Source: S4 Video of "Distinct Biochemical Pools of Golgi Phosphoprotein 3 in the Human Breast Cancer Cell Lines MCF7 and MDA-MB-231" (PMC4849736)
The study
The authors compare the Golgi protein GOLPH3 in three human breast cell lines: non-tumorigenic MCF 10A, and the cancer lines MDA-MB-231 and MCF7. They use cell fractionation, biochemistry and live imaging of GFP-tagged proteins.

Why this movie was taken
Besides GOLPH3, the authors filmed other GFP-tagged proteins that are incorporated in membrane trafficking pathways at the Golgi. This one is ε-COP-GFP, a tagged COPI coat protein, transiently expressed; COPI mediates vesicular transport within the Golgi and from the cis-Golgi to the endoplasmic reticulum. Three panels, labelled left to right: MCF10A, MDA-MB-231, MCF 7. Greyscale shows GFP fluorescence only; no other structure is marked. Live, otherwise untreated cells at 37°C, 14-18 h after transfection, fluorescence microscope with 63x oil objective. The printed clock (minutes:seconds) runs from 00:00 to 00:29 over 120 frames, about 0.25 s per frame. No scale bar is visible in the frames.

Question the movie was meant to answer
How is ε-COP-GFP distributed in each of the three cell lines, how do the structures carrying it behave over time, and how do the lines compare?

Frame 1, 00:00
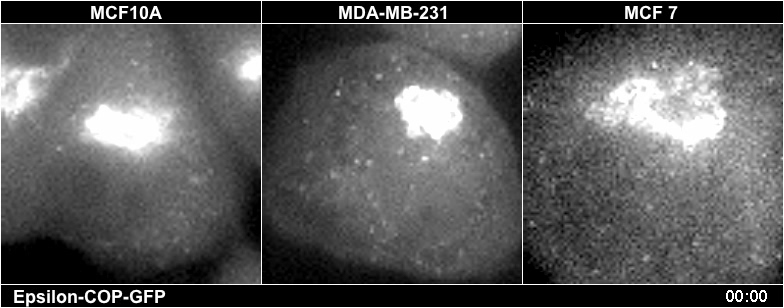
In all three lines, ε-COP-GFP sits mostly on one large Golgi-like structure, with a weaker signal through the cytoplasm and, in places, small puncta. ε-COP is one subunit of coatomer, the seven-protein COPI coat. From other work, Arf1-GTP recruits coatomer from the cytosol onto Golgi and ER-Golgi intermediate membranes, where it gathers cargo and buds vesicles; GTP hydrolysis then releases the coat, typically within tens of seconds. The bright mass therefore reports membrane-bound coat, and the haze probably the soluble pool.

The MCF10A cell holds a compact, elongated Golgi, with similar bright masses in its neighbours and only faint puncta. The MDA-MB-231 cell has a dense, lobed Golgi and many discrete puncta scattered toward the periphery, probably intermediate-compartment or ER exit-site membranes, since single COPI vesicles would be very dim. In the MCF7 cell the Golgi is more open, a curved ribbon with gaps and fainter lobes around a dimmer centre; weak signal makes much of its cytoplasmic speckle indistinguishable from noise.

Golgi shape and expression vary between cells, so one cell per line cannot establish a difference. The next 29 seconds test whether the puncta stay put, travel, or leave the Golgi.

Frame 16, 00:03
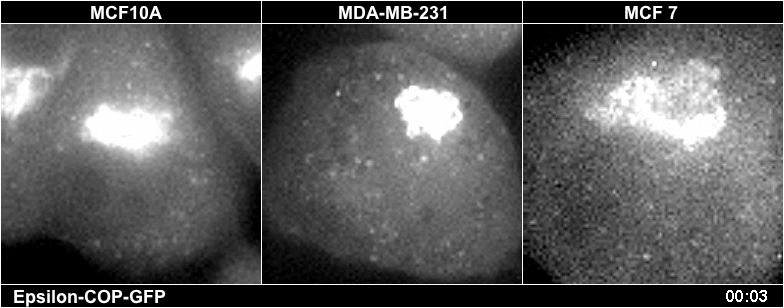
Over these three seconds the coat stays concentrated on the same Golgi membranes in all three cells, with no large carrier visibly pulling away. The MDA-MB-231 cell keeps several of its brighter puncta nearly in place, including one just beside the Golgi and one near the cell edge. That is more like coated intermediate-compartment or exit-site membranes, which tend to dwell or jiggle, than cargo on a sustained microtubule run. One exception is a mid-cytoplasmic punctum that, from about 00:02, steps roughly a seventh of the Golgi's width and comes to lie beside a neighbour, dimming as it arrives. This could be a short motor-driven step toward another intermediate-compartment element; fusion is not resolved.

In the MCF7 cell, a punctum just outside the Golgi persists at almost the same spot, so it is a real coated structure, unlike most of the surrounding speckle. The ribbon keeps its outline and a small protrusion on its lower edge; its flickering interior is no evidence of remodelling.

A steady Golgi signal does not mean a static coat: coatomer may be binding and leaving at balanced rates, which unbleached, saturated fluorescence cannot reveal.

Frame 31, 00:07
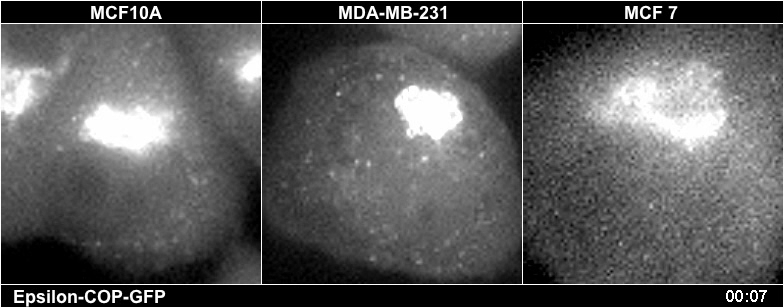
The MDA-MB-231 cell gives the clearest event: a coated punctum in the peripheral cytoplasm, on the side of the cell away from the Golgi, stretches at about 00:06 and resolves into two. One part stays put while the other moves obliquely inward, about a fifth of the Golgi's width by 00:07. This is what a tubule or carrier leaving a dwelling intermediate-compartment membrane would look like, although a second element passing through the same spot cannot be excluded. Elsewhere in this cell the punctum beside the Golgi, a close pair in the mid-cytoplasm and several edge puncta hold their sites, so such movement is the exception.

The MCF7 cell's punctum just above its Golgi dims by about 00:05 and is faint by 00:07, fading almost in place. The Golgi's own inner texture loses about a third of its contrast since the start, so drift out of focus is the simplest reason; coatomer leaving the membrane after Arf1 hydrolyses GTP would look similar and is not shown.

The MCF10A cell also holds faint puncta at its periphery, so these are not unique to the cancer lines. All three Golgi retain their overall shape.

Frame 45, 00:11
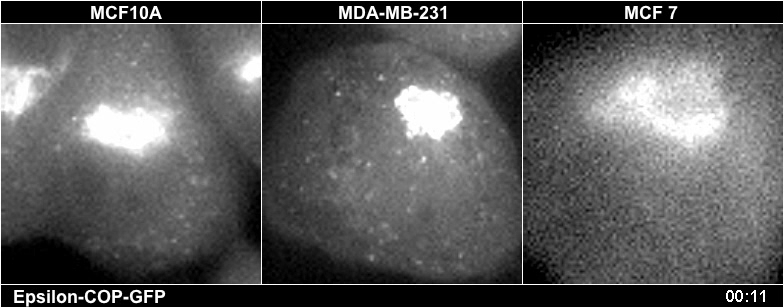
The coat stays on the same Golgi membranes in all three cells. In the MCF7 cell, the small protrusion on the ribbon's lower edge resolves around 00:08 into a dot partly separated from it, is distinct again at 00:09, then fades without moving outward. It is better read as a coated membrane lying against the Golgi than as an extension of the ribbon, and nothing shows it budding or departing. By 00:11 the whole MCF7 Golgi has softened to about half its starting fine contrast and the distant cytoplasmic punctum is no longer clear. Such a cell-wide loss of detail points to focus drift.

The MDA-MB-231 cell stays sharp and keeps its punctum beside the Golgi and several edge puncta in place, now for about eleven seconds. One member of its mid-cytoplasmic pair loses about half its signal while its partner remains bright, so local coat loss is possible there, as is a small axial movement. Near the cell margin, a faint punctum becomes visible around 00:09 and runs about a fifth of the Golgi's width in 1.5 s, past a dwelling punctum, before it is lost around 00:11: probably a small coated carrier on a short microtubule run, far from the Golgi. The MCF10A cell's faint peripheral puncta show no clear directed run.

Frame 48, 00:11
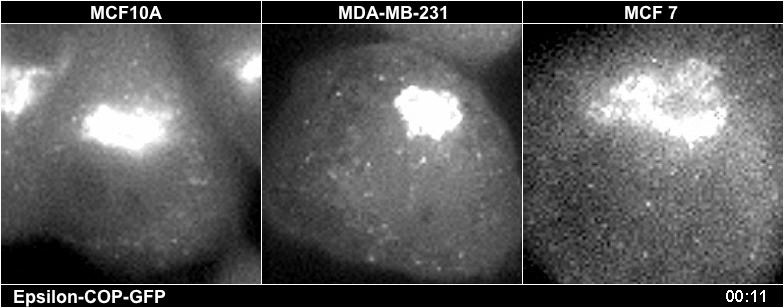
The MCF7 cell's coated membranes come back into view together in under a second, so they persisted through the blur. The Golgi regains its lobes, gaps and fainter inner network, while the dot at its lower edge and a distant cytoplasmic punctum sharpen at the same time. Coatomer recruitment would not be expected to restore structures across the whole cell so abruptly; a return to focus explains it better.

A punctum just above the Golgi also returns to about its original brightness, probably the one that dimmed over the preceding seconds, so that dimming was mainly focus rather than lasting coat loss. The lower dot's return at the same spot supports a coated membrane held close to the ribbon, although contact cannot be resolved.

The MDA-MB-231 and MCF10A cells show no clear change in Golgi shape or punctum position, as expected for membranes that dwell longer than this sub-second interval.

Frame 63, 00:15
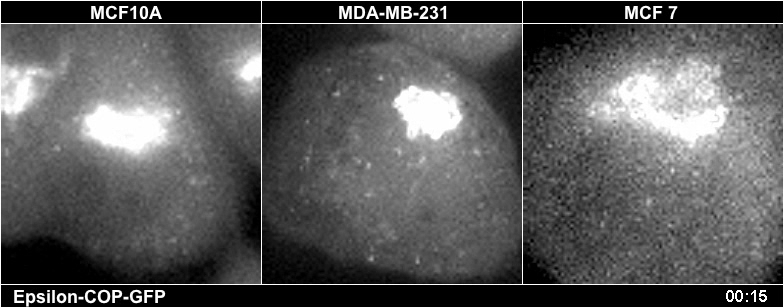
The MCF7 cell's coated membranes now change brightness one by one while the Golgi stays sharp. From 00:12 to 00:15 the punctum above the Golgi falls to about half its signal in place and the lowest cytoplasmic punctum fades nearly to noise, yet the dot at the ribbon's lower edge barely dims and the distant punctum below the Golgi, though dimmer, stays clear. Over the same seconds a punctum just beyond one end of the ribbon and another below it brighten. Because the Golgi keeps its lobes and gaps, a single cell-wide loss of focus does not explain this. Coat loss at some sites and gain at others would, and so would small axial movements or a slight tilt of the cell. The lower dot does not move outward, so it still gives no evidence of budding.

The MDA-MB-231 cell keeps its Golgi outline, including a short finger on the lower margin that keeps the length it had at the start, so this is a stable coated lobe rather than a growing tubule. In the mid-cytoplasmic pair, the dimmer member slowly regains signal at its own site with the spacing unchanged, which suits recovery of coat on a dwelling membrane or a return toward the focal plane. The punctum beside the Golgi dims but remains visible. The MCF10A cell keeps its Golgi shape and its small group of peripheral puncta nearly in place.

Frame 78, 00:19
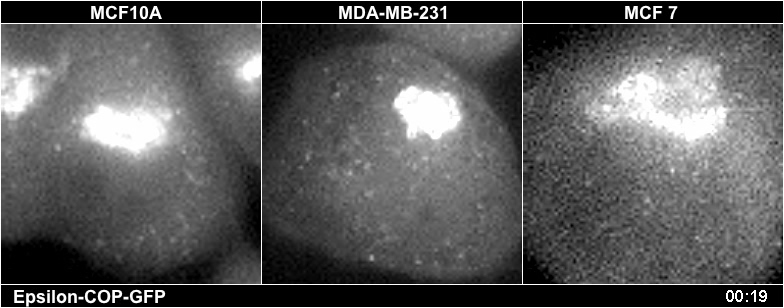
The coated membranes in the MCF7 cell mostly hold their sites. Two cytoplasmic puncta below its Golgi stay at almost the same positions from 00:15 to 00:19, and one of them grows brighter while the other does not. Their fixed sites mark them as coated membranes, probably intermediate-compartment or exit-site elements, and show that MCF7 has peripheral coat too. A punctum just beyond one end of the ribbon is also steady throughout. The dot at the ribbon's lower edge and the punctum above the Golgi meanwhile sink to the noise without travelling. The ribbon keeps its curve and stays fairly sharp to about 00:17, then softens slightly, so focus may add to these losses late on but does not account for the opposite trends.

The MDA-MB-231 cell keeps its edge puncta in place, while the fainter mid-cytoplasmic group shifts its pattern without a traceable long run. The Golgi's lower finger keeps its length, with no detachment seen, and the punctum beside the Golgi stays in view at reduced brightness.

The MCF10A cell retains a punctum beside its Golgi and its peripheral cluster, where neighbours seem to shift slightly, perhaps jiggling on the spot.

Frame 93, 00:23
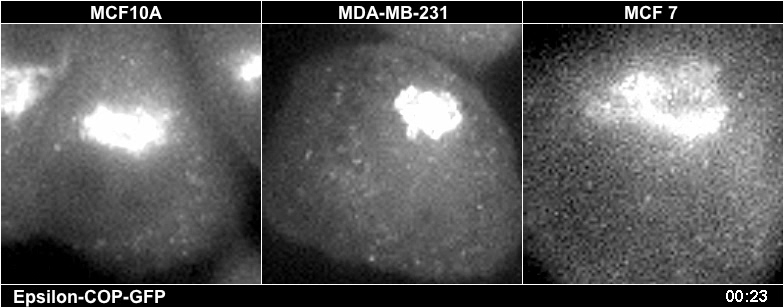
The MCF7 cell's coated punctum just beyond one end of its Golgi ribbon stays at almost the same spot from 00:19 through 00:23. It flickers in single frames but never leaves its site, so it is a real membrane held beside the Golgi, probably an intermediate-compartment element, and not a carrier setting out. The cytoplasmic punctum well below the ribbon likewise remains at its site. The ribbon itself is a little soft without changing shape, which limits how far brightness changes can be read as coat binding or release.

The MDA-MB-231 cell gives the clearest local change: the punctum beside its Golgi, at its site since the start, slides sideways by less than a tenth of the Golgi's width around 00:21 to 00:22 and becomes fainter. A short step combined with coat loss or a small axial movement would fit; it does not run toward or away from the Golgi. A bright peripheral punctum level with the Golgi has also been losing signal in place, while the lower-edge punctum stays strong, so the dimming is local and not general bleaching. The Golgi keeps its lower finger, and the fainter mid-cytoplasmic group again changes pattern without a traceable run. The MCF10A cell's Golgi and the punctum beside it hold position.

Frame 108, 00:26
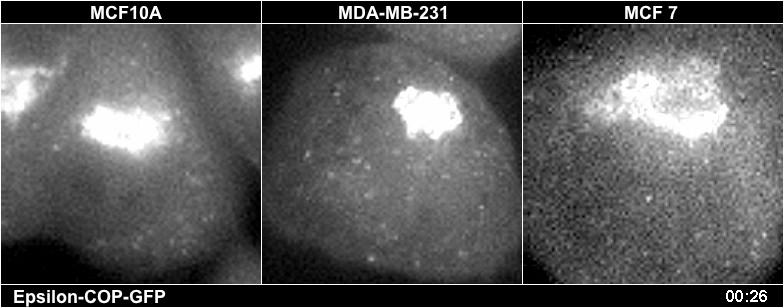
The MCF7 cell's coated puncta stay anchored while detail starts to return. The punctum beyond the ribbon's end keeps its site and makes no outward run, which fits a tethered intermediate-compartment membrane. The dot at the ribbon's lower edge becomes distinct again around 00:24 at its former site, before the ribbon sharpens from about 00:26. It may have regained coat or moved back toward the focal plane; either way its membrane had probably stayed beside the Golgi. The punctum well below the Golgi also holds its site through 00:26, showing again that peripheral coated membranes can stay anchored.

The MDA-MB-231 cell's Golgi keeps its lower finger at an unchanged length, with no detached fragment seen, and its lower-edge punctum stays put. The punctum that slid beside the Golgi is now faint.

The MCF10A cell's Golgi and peripheral cluster do not clearly change. Its punctum closest to the Golgi begins to blur against the Golgi margin from about 00:25, while a slightly more distant one stays crisp. Docking, coat loss and an axial movement are all possible.

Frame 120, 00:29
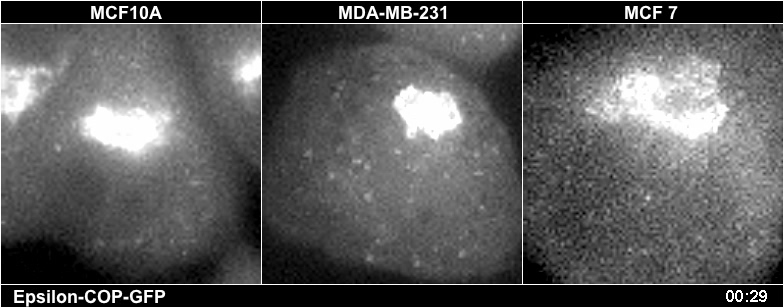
The coat ends the movie where it began, concentrated on one stable Golgi per cell, with no carrier seen leaving. The MCF7 cell comes back into sharper focus between 00:26 and 00:29, and the ribbon's gaps and lobes reappear in their earlier arrangement, so its membranes persisted. The punctum well below its Golgi stays visible at one site throughout these three seconds. A second punctum nearer the ribbon also keeps its place to the end; it flickers in single frames, which is too close to noise to read as coat cycling. The punctum beyond the ribbon's end is still present, if dimmer.

The MDA-MB-231 Golgi keeps the same lower finger, a stable coated lobe. Its edge puncta hold position while the mid-cytoplasmic group reshuffles. In the MCF10A cell, the punctum closest to the Golgi is now only a faint blur against its margin, while the one slightly farther out stays crisp and in place, so a focus change across the whole cell is unlikely to be the cause.

All three lines thus share Golgi-bound coat plus mostly dwelling puncta. The more conspicuous MDA-MB-231 puncta could reflect focus, expression or signal quality, so one cell per line shows no line-specific behaviour.

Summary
COPI coat assembles on Golgi and ER-Golgi intermediate membranes when, from other work, Arf1-GTP recruits coatomer from the cytosol; GTP hydrolysis later releases it (PMC13279273). ε-COP-GFP therefore marks coated membranes over a haze that is probably soluble coatomer.

In all three cells, coat stays concentrated on one Golgi from 00:00 to 00:29: compact and elongated in MCF10A, dense and lobed in MDA-MB-231, an open ribbon in MCF7. The MDA-MB-231 Golgi keeps a short lower finger of constant length. Peripheral puncta mostly dwell. In the MDA-MB-231 cell the punctum beside the Golgi dims from about 00:12 and slides slightly at 00:21 to 00:22, while a lower-edge punctum holds its site to the end. Short movements are the exception: a step beside a neighbour (00:02 to 00:04), a peripheral punctum that stretches and separates into two (00:06 to 00:07), and a short run near the margin (00:09 to 00:11).

The MCF7 cell drifts out of focus until 00:11, then its Golgi and puncta return together in under a second. Later its puncta brighten and dim separately at fixed sites, and one beyond the ribbon's end stays there to the end. No carrier is seen leaving any Golgi.

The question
The movie answers partly. Distribution is clear at 00:00 and 00:29: each line carries ε-COP-GFP mainly on the Golgi, with diffuse cytoplasmic signal and puncta. Over time, the Golgi keep their overall shape and most traceable puncta dwell or jiggle; the few movements seen cover only about a fifth of the Golgi's width or less. In the companion GFP-Rab6A movie, filmed at the same rate, the MDA-MB-231 cell shows many longer straight runs, so sampling rate alone does not explain their rarity here. Single vesicles, coat exchange and faint fast carriers remain unresolved.

The comparison is weak. The MDA-MB-231 cell shows the most conspicuous puncta and the only clear short runs, and the MCF7 cell the most open Golgi. With one main cell per line, unequal signal and MCF7 focus drift, neither can be called a line difference. No difference in carrier release from the Golgi is visible.

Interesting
1. A peripheral punctum in the MDA-MB-231 cell stretches and becomes two, and one part moves away (00:06 to 00:07). It could be a carrier leaving an intermediate-compartment membrane, or two elements crossing. Confidence: fairly high for the separation, low on mechanism. Test: fast volumetric imaging with ERGIC-53 and Sec31, with and without nocodazole.

2. Coated puncta keep their sites, including the MDA-MB-231 lower-edge punctum, one near the MCF10A Golgi and the MCF7 punctum well below the ribbon, which is lost only in the blur near 00:11. They could be intermediate-compartment membranes held near ER exit sites; in other human cells COPII puncta stay at exit sites while COPI can move with intermediate-compartment membranes (PMC13279273). Confidence: fairly high for dwelling, moderate for identity. Test: co-image ERGIC-53 and Sec31.

3. Puncta in the same cell change brightness independently: in MDA-MB-231 one level with the Golgi loses about half its signal between 00:15 and 00:23 while the lower-edge punctum stays strong, and MCF7 puncta diverge from 00:12 to 00:15 under a sharp Golgi. This could be local coat loss and gain, but small axial movements may explain it. Confidence: fairly high that the changes are local, low on cause. Test: two-colour volumetric imaging of coat and a membrane marker; photobleaching of single puncta would measure coat exchange.

